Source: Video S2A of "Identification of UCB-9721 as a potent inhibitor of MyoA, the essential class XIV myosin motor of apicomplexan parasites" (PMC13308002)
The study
The authors screened for compounds acting on Toxoplasma gondii myosin A (TgMyoA), and used docking, mutated motors and chemical analogs to study how one compound binds. Recombinant motors were tested in an in vitro motility assay.

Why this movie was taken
It belongs to a set comparing wild-type TgMyoA with motors mutated at single residues (R249A, E275A) of the predicted compound-binding pocket. This one should be the wild-type motor, without test compound. There are no cells: purified myosin is adsorbed to a glass surface and fluorescently labeled actin filaments lie on it. Bright rods and dots on the dark background are actin filaments; the myosin is not visible. Single panel, grayscale, 150 frames, 640 × 480 pixels. Frame interval and scale are not given.

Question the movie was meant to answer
How do actin filaments behave on a surface coated with this motor, for comparison with the mutant motors?

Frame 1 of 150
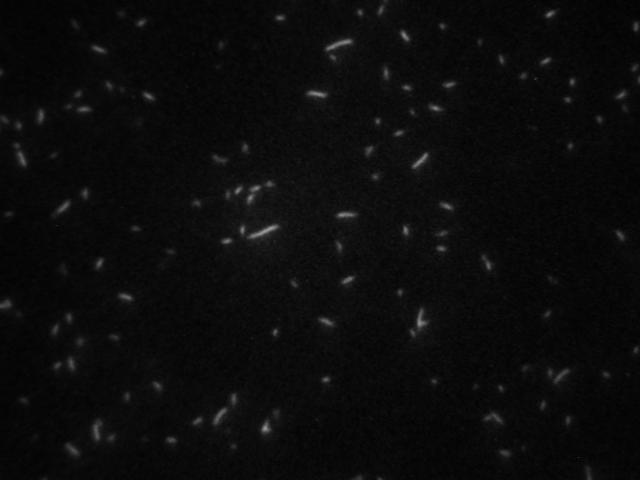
The system is a stripped-down version of the parasite's gliding motor: many fixed TgMyoA molecules acting on loose actin filaments. In Toxoplasma, MyoA is anchored in the inner membrane complex beneath the plasma membrane, and its pull on short actin filaments drives gliding and helps the parasite invade and leave host cells. From other work, this is a fast, single-headed motor that spends little of each ATP cycle bound to actin, so smooth travel needs several heads taking turns. Here the geometry is inverted: with the motors held on glass, each power stroke should push actin along its axis, pointed end leading. Filament speed and the fraction moving then report motor function, giving the baseline for judging whether R249A or E275A impairs the motor itself.

At this moment the actin is dispersed over the surface, mostly as short rods and dots with a few longer filaments. They point in all directions, as expected when filaments land at random and motors lack common alignment. Most are nearly straight, consistent with actin's stiffness at these lengths; the few V-shaped forms are probably bent or crossing filaments. Their sharp outlines suggest that most lie close to the surface, probably held by myosin, but one frame cannot show whether they are gliding or stalled.

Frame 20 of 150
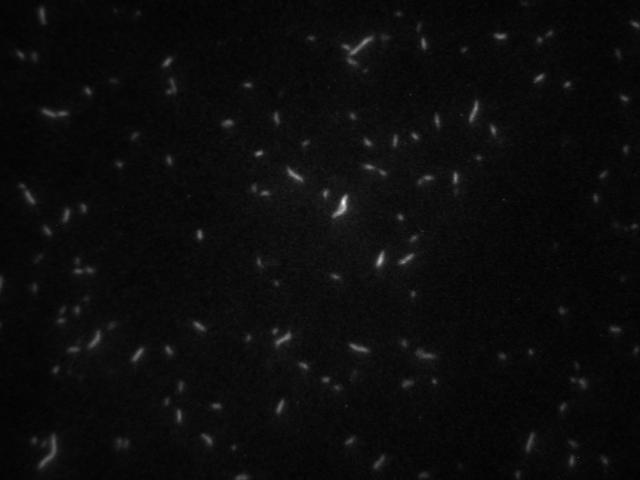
The motors are active: most actin filaments glide over the surface, each along its own axis and in its own direction, so bulk drift cannot explain the motion. The long central filament advances about two of its own lengths at a fairly steady pace, which suggests enough heads take turns that it neither stops nor detaches.

Paths are set at the leading end, where the free tip probably swings thermally before the next head binds it. One filament arcs round to a new heading; another curls into a hook, straightens and runs back the way it came. Such tight turns probably mean the front was briefly held while motors behind kept pushing. The central filament's late Y shape fits it meeting a neighbour, and its bright, bent form now probably reflects overlap.

A few dots have not moved at all, perhaps held by inactive heads or stuck to the glass. The stalled alternative is therefore ruled out for most filaments; absolute speed remains unknown without a scale.

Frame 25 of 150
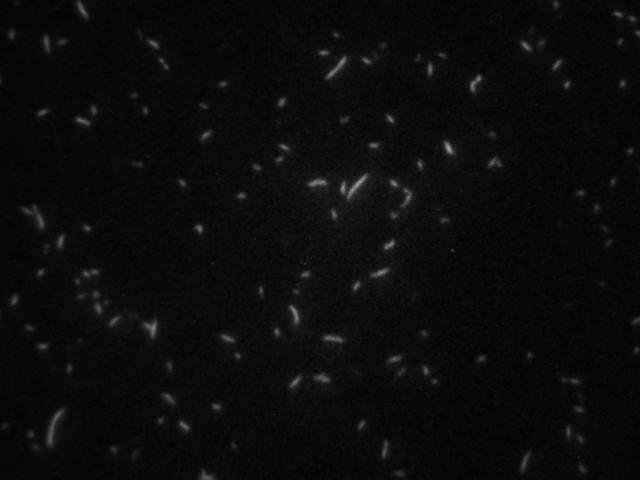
The motors keep driving actin without a visible loss of activity, and this interval shows what happens when paths cross. The bright, bent form in the centre resolves into two filaments: they lie side by side, open into a V, then separate, the long one straight again and a short one gliding off on its own course. This supports the overlap reading and argues against a branched or broken filament. Since each filament is bound to its own set of heads, they probably slide past one another without lasting attachment. The long filament near the top likewise leaves its cluster of short neighbours, advancing about one length.

Steering still begins at the front: a filament left of centre swings onto a new heading as it travels. A nearly straight one to the upper right instead kinks when its front almost stops while the rear keeps advancing, which suggests a brief hold. Several dots remain in place while others pass, so local sticking or inactive heads remain the likely cause.

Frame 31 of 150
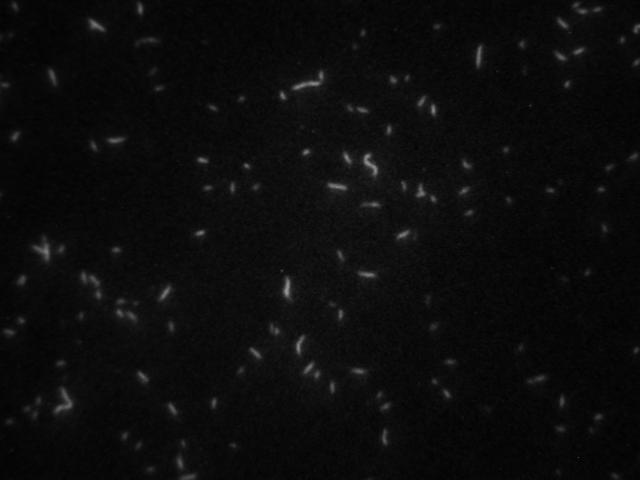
The fixed motors now show how they guide a filament: the body follows the track its front laid down. The long central filament's leading tip swings up and doubles back, then turns again, leaving it S-shaped. Its first bend stays at nearly the same place on the surface while the rear feeds through it. That argues against buckling behind a stuck tip, and suggests that heads bound along the filament restrain sideways movement, with only the unbound front free to swing. The wide range of turns probably reflects where the next head happens to catch the tip.

Elsewhere, the bent filament to the upper right straightens as it glides on, so its curve was elastic rather than a break. The lower-left filament folds sharply as it advances; there a partly held front remains possible. The long upper filament's new hook is a short neighbour arriving at its rear, and the star-like form at the left edge is probably also overlap.

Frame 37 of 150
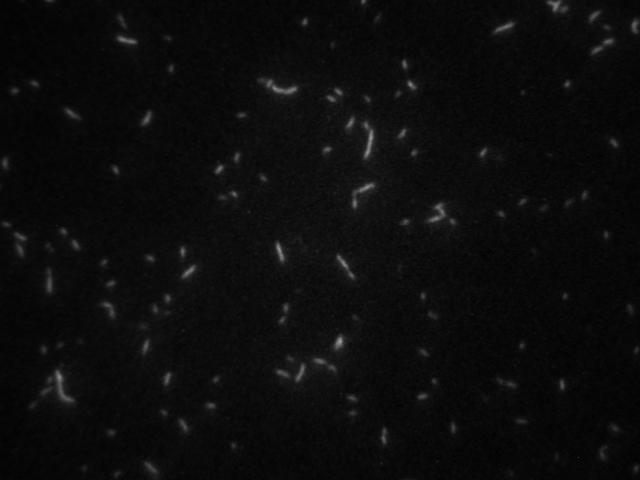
The heads along each filament keep it on its front's track, and the central filament now completes the test: its front runs on away from the bend, the bend stays almost fixed on the surface while the rear feeds through, and the S opens into a nearly straight rod. Actin's stiffness probably helps the straightening, but a stuck tip would have kept the bend.

Sharing a track does not stop the motors. Below it, two filaments approach from opposite sides, merge into one short, bright rod, then lengthen into a thinner, jointed one. They are probably sliding past each other in opposite directions, each on its own heads. Another pair forms a T where they meet; the longer member keeps gliding as its front tilts onto a new heading, perhaps deflected by its neighbour.

The lower-left filament unfolds but travels little, so partial holding there remains possible. The upper filament's hook separates from it, confirming a neighbour.

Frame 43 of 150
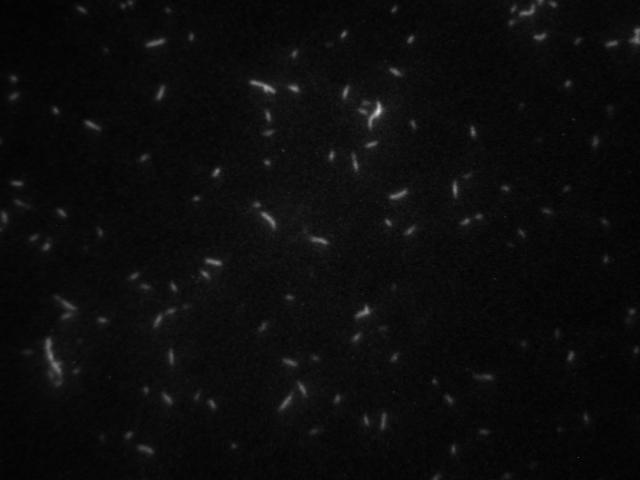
The heads drive long and short actin at broadly similar speeds: the long upright filament in the upper centre and a much shorter one just below it both climb steadily, without obvious pauses. That fits a surface with enough heads for even short filaments; from other work, speed is then limited mainly by how fast heads release actin rather than by how many pull.

The jointed rod now parts into two filaments leaving in opposite directions, which supports opposed sliding on separate heads. Higher up, a hooked form also opens into two: the short member runs straight, while the longer weaves, arching one way then the other, so its wandering front is still being recaptured at changing angles. The curved filament near the top straightens as it glides on, while a short neighbour heads away.

The lower-left filament advances nearly its own length, about the pace of the others, so any earlier holding was partial or brief. A few dots remain fixed, so local sticking persists.

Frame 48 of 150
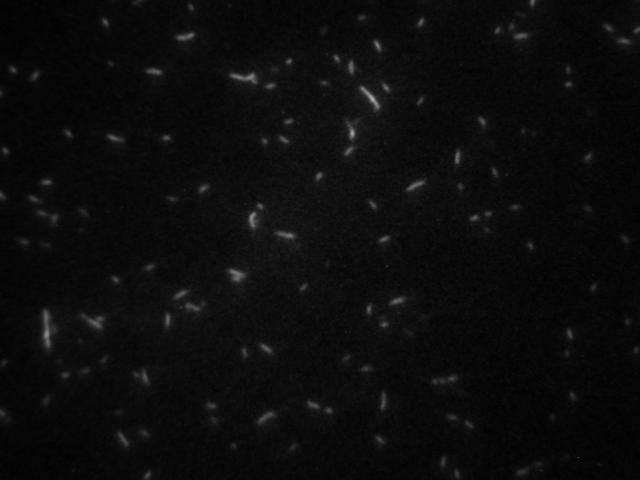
The motors keep most actin gliding, but one filament left of centre shows what happens when the front is held while heads behind keep pushing. Its front stays beside a short, immobile filament; the body swings sideways, then folds into a C as the rear closes in. A filament just to its right meanwhile glides steadily leftward, so the pushing surface is not generally inactive. The front is probably pinned by a defective head or by the stuck neighbour, and the swing suggests that few heads grip the rear. The track rule therefore has exceptions, and buckling remains plausible for some hooks.

The long filament in the upper centre, until now climbing, shows the usual case: its front swings over to the left, the rear follows around the arc, and it straightens, while a short neighbour leaves. The filament that had been weaving below it now runs straight. The lower-left filament keeps advancing, further evidence against permanent holding. Other short filaments form a V, then separate, again fitting brief overlap without lasting attachment.

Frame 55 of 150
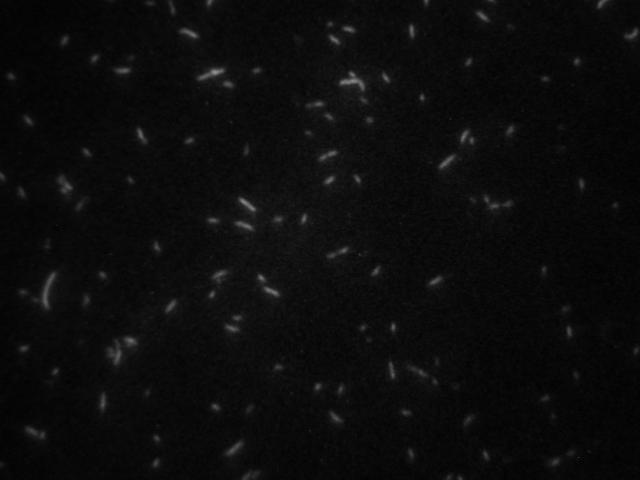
The motors here win out over a hold. The C-shaped filament left of centre keeps changing shape beside its short, immobile neighbour: it partly straightens, kinks into an S and bows the opposite way. It then snaps into a straight rod and glides off. Reversal of the bend fits a held front being pushed by an unsteady few heads behind. The neighbour leaves as well, in roughly the opposite direction, so it was not permanently stuck to the glass; perhaps the two were transiently attached and pulled against each other. That qualifies the earlier notes' view that contacts leave no lasting attachment.

A filament near the top left may be held too: it curls, reopens and rotates with little net travel while others pass.

Elsewhere the usual track-following continues. The long filament in the upper centre meets a short one, its front turns aside, and the rear follows around the bend; contact may have deflected it. The long lower-left filament advances about one length, now in a smooth arc, so neither filament shows the motors weakening.

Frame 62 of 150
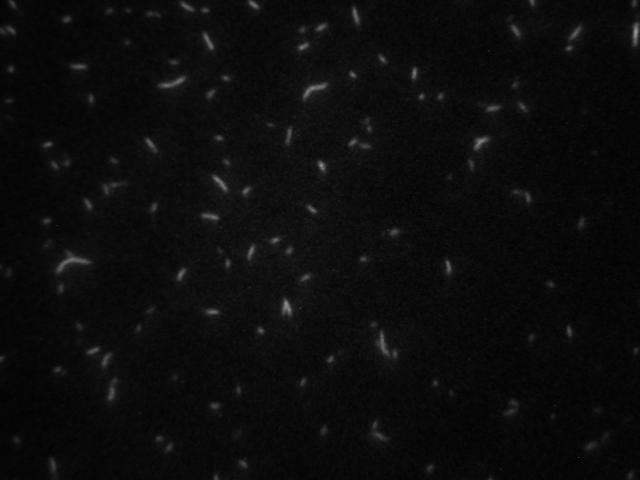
Each motor-bound filament travels independently, and a short one left of centre now shows it: it runs rightward across a longer filament heading the other way, touches the rear of a second, then leaves up and to the right. Both longer rods keep their headings and advance about as far as the long filaments above, while the short one covers slightly more. That again fits speed set by the heads' cycle rather than filament length.

Just below, a rear filament catches the one ahead. Their overlap shortens into a bright rod, then splays into a V. Local differences in active heads, or a few that resist, could explain the slower leader.

The lower-left filament's front swings right and its body bends into an arch; the spur at the apex is probably a crossing neighbour. The upper-centre filament straightens, then its front dips. Several dots stay fixed, so local sticking persists without any visible general slowdown.

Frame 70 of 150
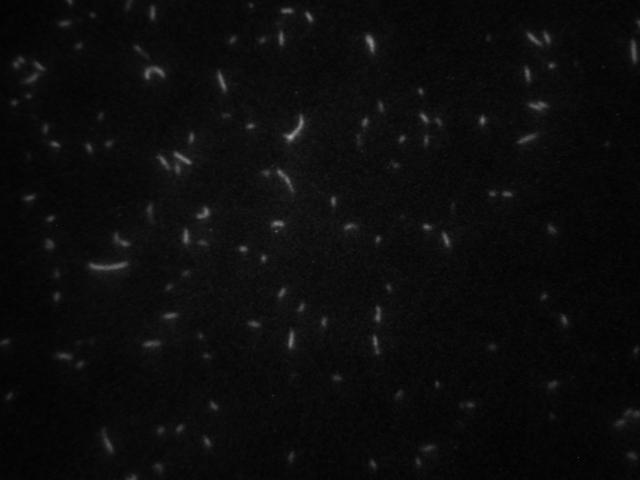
Two filaments show what happens when motors keep pushing actin whose front is probably held. The lower of the two leftward-gliding rods left of centre stops almost at once, then arches, hooks, kinks into an S and curls while making almost no net progress. Near the top left, a gently curved filament glides briefly; its front then stays nearly fixed as the rear closes in, bowing the body into an arch. Neither has an obvious stalled neighbour beside it, so a slow or defective surface head is a likely anchor. Such local holds also explain how a rod that was gliding well can suddenly stall.

Unheld filaments keep moving. The long lower-left filament advances about one length as its arch becomes a shallow bowl, while the upper-centre filament turns downward, with its rear following the bend. The V below centre separates into a rod moving down and a short filament heading left, again fitting overlap without lasting attachment.

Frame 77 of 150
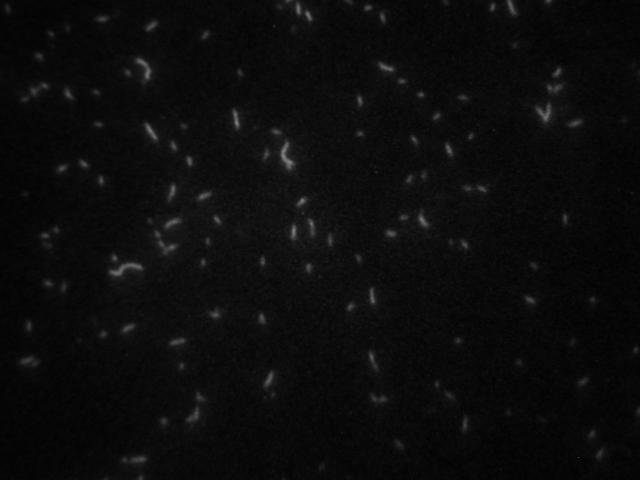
The motors have freed one held filament while another stalls, so the holds are local and can reverse. The curled rod left of centre begins to uncurl before a rising neighbour reaches it. The two cross, and the rod glides off leftward while the neighbour leaves up and to the right. Its anchor probably simply let go, or the heads behind pulled it loose.

The long lower-left filament, a steady mover until now, slows. Its front then stays almost fixed while the rear closes in, so the body buckles into a wave. A short filament lies still beside its rear, too far back to block the front, so a slow head under the front is the likelier cause. The arched filament near the top left keeps flexing in place.

In the upper centre, the lower long filament develops a joint, then parts into two pieces with different headings. It was never one filament: a thin, long one and a brighter, short one came together just before this interval, overlapped end to end, and now separate. The parting is therefore another case of overlap rather than breakage.

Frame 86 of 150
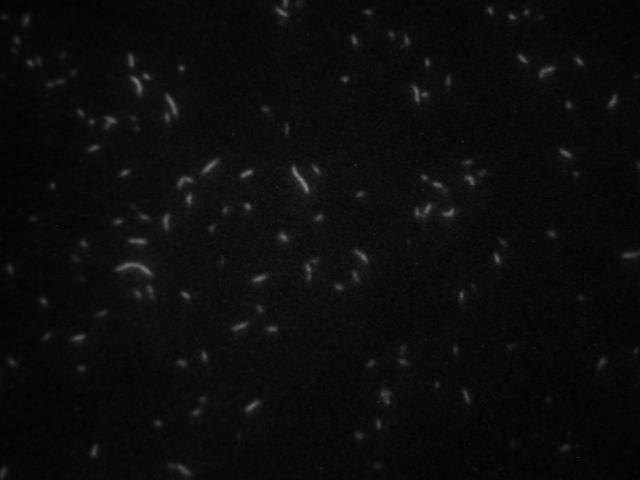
The motors have now freed both long filaments that were held, but one probably leaves its tip behind. Near the top left, the arched filament unbends and glides off down and to the right as a nearly straight rod. An immobile dot stays where its front had been held; the filament's total brightness falls by about a fifth, and the dot carries about that amount. The held tip most likely snapped off while the rest was pushed on. In other motility assays too, myosin forces buckle and sever actin [PMC7948409]. A rising neighbour passes only after release starts, so it was probably not the trigger.

The long lower-left filament frees later: its front stays almost fixed while the rear kinks and hooks across a short neighbour, then creeps forward and turns down, opening the body into a smooth arch. The neighbour slides clear just before, so contact may have added drag; a slow head letting go of the front would look similar.

Unheld filaments keep pace. The upper-centre filament's S shape opens as its front leads downward by about one length, again fitting track-following. At the upper right, a V parts into two filaments leaving in opposite directions, another case of overlap. The rod freed earlier left of centre crosses a short neighbour and continues leftward, with no sign of general motor slowdown.

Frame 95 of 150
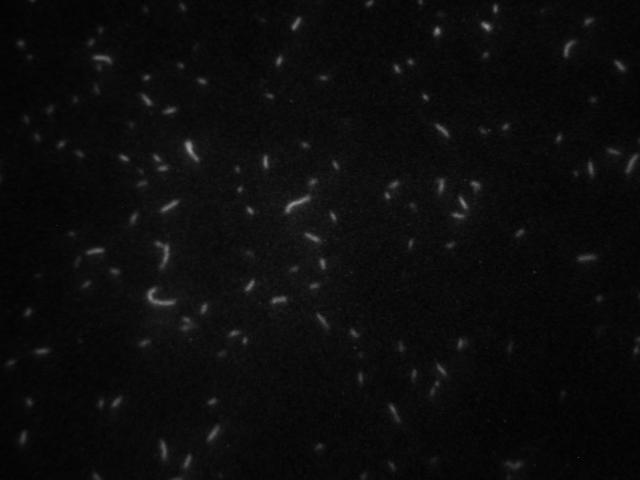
The heads are now pushing the freed long lower-left filament into a second hold. It first unbends and leads downward, but its front then slows beside short neighbours while the rear keeps closing in, so the body buckles into an S and then a hook. The front turns and creeps rightward, so it is slowed rather than fixed. Contact may add drag, but slow heads beneath it are equally plausible.

The upper-centre filament shows the contrast: its front swings from down-right to down-left, the bend stays near one spot on the surface, and the rear feeds through until the filament is nearly straight. Even when it almost stops for about two frames, front and rear slow together and the body does not buckle. That is track-following with a brief pause, perhaps drag spread along the body rather than a pinned front.

Opposed sliding recurs twice. The rod freed near the top left meets a rising short filament; together they briefly look longer, then the rod's rear brightens while its front keeps going. Left of centre, a descending rod and a rising neighbour likewise join and overlap in a short, bright rod. The hook that then appears at its upper end is a third, short filament arriving from the upper left.

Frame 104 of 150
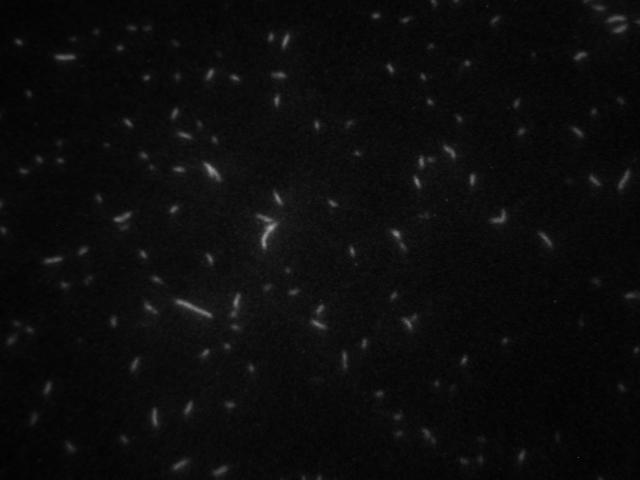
The motors have carried the long lower-left filament out of its second hold. Its hooked rear opens while the front keeps moving right, and within a few frames the body is almost straight. It then glides about one body length in total without buckling again, so the heads beneath it remain able to drive it. Release of a slow head or loss of contact with the short neighbours would both fit.

The crossings seen earlier now resolve. Left of centre, the hooked form separates into a descending rod and a rising short filament, supporting opposed sliding; the small piece that briefly lies between them is the third filament, which crosses and continues downward. No fragment is needed to explain it. The rod freed near the top left likewise parts from its rising partner, then meets another.

The upper-centre filament gives the clearest case. A short filament crosses it from the right and another touches its left side, briefly making a three-pronged form, yet it still advances more than its own length. Its own heads evidently overcome any drag from these contacts.

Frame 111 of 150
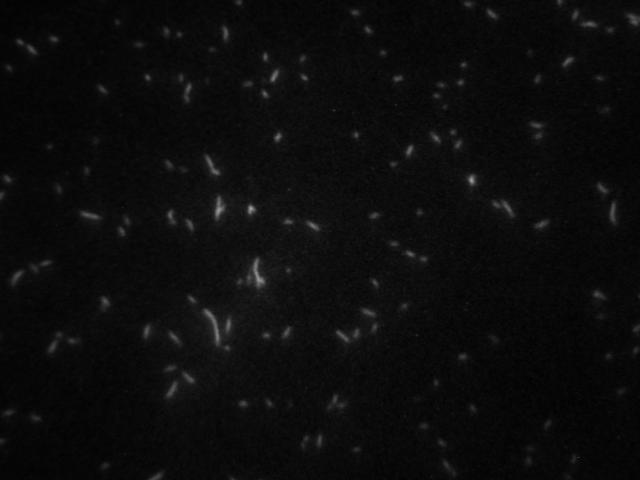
The heads behind again outrun the front of the long lower-left filament, but this third hold is the shortest. Its front nearly stops for about three frames while the rear keeps advancing at its former pace, so the straight rod buckles into a wave. The front then turns downward and the rear follows, opening the body almost straight. No neighbour visibly touches the front when it slows, so a slow or defective head is the more likely cause here. Repeated holds are understandable in so long a filament, which needs every part of its track clear.

The upper-centre filament sheds its two crossing partners and glides down about one length before short filaments meet its front. The partner on its left barely travels and curls into a compact hook, suggesting that short actin can be held too.

At the right, a V and a rod merge into one curved form, then part in opposite directions, again fitting opposed sliding.

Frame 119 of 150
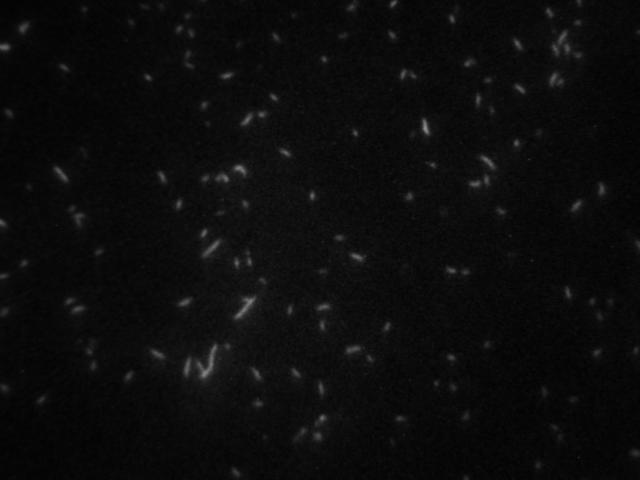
The motors turn the upper-centre filament through a brief hold of its own. Its front hardly advances at first while the rear closes in, leaving a short, bright, kinked body among short neighbours. The front then breaks away down and to the left, the bend stays near one spot, and the rear feeds through until the filament is almost straight. Contact drag or a slow head could explain the pause; the recovery is again track-following.

The long lower-left filament advances nearly one length without buckling, its front curving the same way before meeting a short filament in a V. The shared heading is probably chance rather than flow, since a nearby filament glides steadily down and to the right.

Two short filaments below merge into a Y and separate in different directions, fitting overlap. The compact hook noted earlier opens into a short filament, which leaves upward, and a small companion, so it may have been overlap rather than one curled, held filament.

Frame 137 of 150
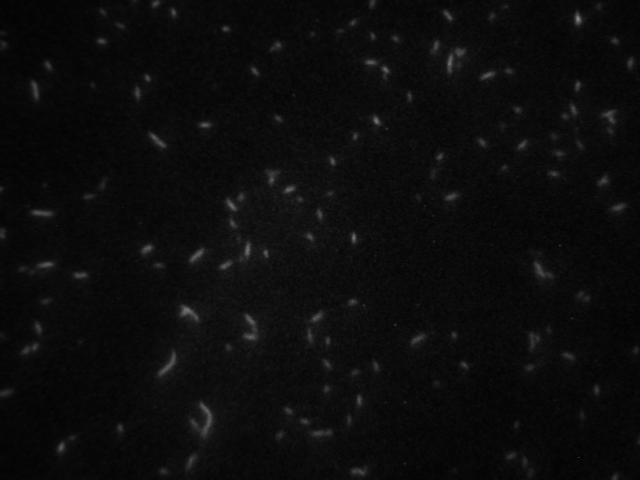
The motors carry both long lower-left filaments through turns, but the lower one needs a short hold to make its hairpin. Its front leads down-left across a short neighbour, then barely advances for about five frames while the rear closes in, so the body folds tighter and the bend bulges outward. The front then breaks away down-right, the rear follows around the bend, and the body is almost straight before it arcs again. The neighbour had slid clear as the hold began, so a slow or defective head probably held the front. The upper filament arches, hooks and re-straightens while advancing about three lengths, probably because heads along the track restrain all but its free tip.

A short rod meanwhile rises steadily past the upper filament, opposite to its overall travel. Their paces are broadly similar, again fitting speed set by the heads' cycle, and its direction strengthens the case against flow.

Another descending rod above them slows as a short neighbour joins it in a Y, then an inverted V. Contact drag or a slow head could explain this. No general slowdown is visible, so the wild-type motors seem to remain active late in the movie.

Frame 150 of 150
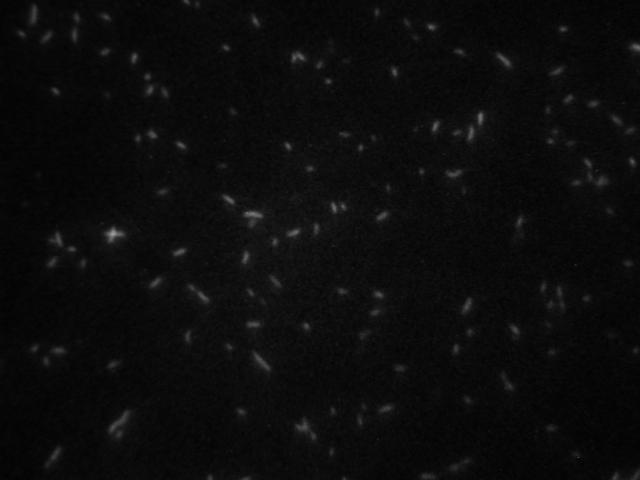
The wild-type motors are still moving most actin in the last frames. The descending rod above the lower-left filaments sheds its short neighbour, which leaves leftward, then forms a V with a rising filament. The two part in opposite directions, and the rod covers over three lengths at a nearly even pace. Its slowing was therefore brief, and its passage close by an actin dot that stays fixed throughout suggests sticking is very local.

The upper lower-left filament weaves without buckling, its rear following each turn of its front, while the lower one straightens and leaves the field. Two rods at far left converge into a bright cross, unresolved at the end.

Toward the top left, an apparent single rod shrinks to a bright dot, then opens into two short filaments, which probably slid past each other end to end. Above it, the dot left where the held filament broke has not moved, as expected if its anchor never lets go.

The baseline is sustained gliding with brief, local holds; whether R249A or E275A alters it needs the mutant movies.

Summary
Many TgMyoA heads fixed to glass push loose actin filaments along their axes, and ATP-driven cycling keeps the motion going. The movie gives no frame interval, so times are in frames. Filaments lie in all directions at frame 1; by frame 20 most are gliding on independent headings, and their velocities average to almost zero, which excludes bulk flow. The front sets the path: its free tip probably swings until a head catches it, and the body then follows that track (frames 25–37, 86–95). Long and short filaments move at broadly similar rates. Holds interrupt this: when a front stalls while heads behind keep pushing, the body buckles, then usually frees itself (43–55, 62–86, and the hairpin at 119–137). One long filament is held three times between frames 70 and 111, yet recovers each time. Another, held near the top left, probably breaks free by leaving its tip behind (77–86). Crossing filaments mostly slide past each other. Most immobile dots are held for tens of frames rather than for good: some leave, one when a gliding filament reaches it (48–55), and others are gliding actin that stalls. Typical speed changes by less than 5% between successive 25-frame blocks, so the motors do not slow.

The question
On this surface, presumably wild-type TgMyoA, most actin filaments glide persistently, in random directions and at fairly steady pace, with brief local holds; only about 6% of ten-frame track segments show almost no net travel. The paper's supplement lists an average of 4.6 μm/s for wild type, 0.0 for R249A and 0.6 for E275A. The companion movies, matched to the mutants by file order, fit this: about 94% of segments barely move in the R249A movie, while in the E275A movie typical travel per frame is about one-eighth of that here and about 29% barely move. If the frame rates are equal, R249A all but abolishes motility and E275A slows it strongly. The match also supports identifying this movie as wild type. In earlier work from the compound's field, wild-type TgMyoA likewise moved 92.5% of filaments at 4.6 μm/s [PMC10185354]. Without scale or frame interval this movie alone gives no absolute speed, and it says nothing about the compound.

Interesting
1. Filaments buckle repeatedly behind a stalled front (43–55, 62–86, 86–111, 119–137). Slow or defective heads may act as anchors, and longer filaments may meet more of them. The hold is clear; its cause is uncertain, since neighbours could add drag. Mask ATP-insensitive heads with unlabelled actin, which raised the moving fraction without the speed loss often caused by spin purification in muscle myosin [PMC6494787], then count holds per distance against length.

2. Fronts make tight turns while bends stay near one spot on the surface (25–37, 86–95). This probably reflects the unbound tip's length, and so the spacing of active heads. I am confident of the track-following, moderately of the link to spacing, because some tight turns, including the late hairpin, come from held fronts instead. Vary motor density and measure path curvature, leaving out turns made during a hold.

3. One held filament loses about a fifth of its brightness as it frees itself, and a dot with about that brightness stays at the held site to the end (83–150). Breakage at a pinned tip is the best reading, from one event. Myosin forces sever actin in other assays, less so at low motor density [PMC7948409], and gliding microtubules break mostly when pinned and bent [PMC9719553]. Lower the motor density and count dots left behind. By contrast, the rods that part at 70–77 and 137–150 are better read as two filaments overlapping end to end.

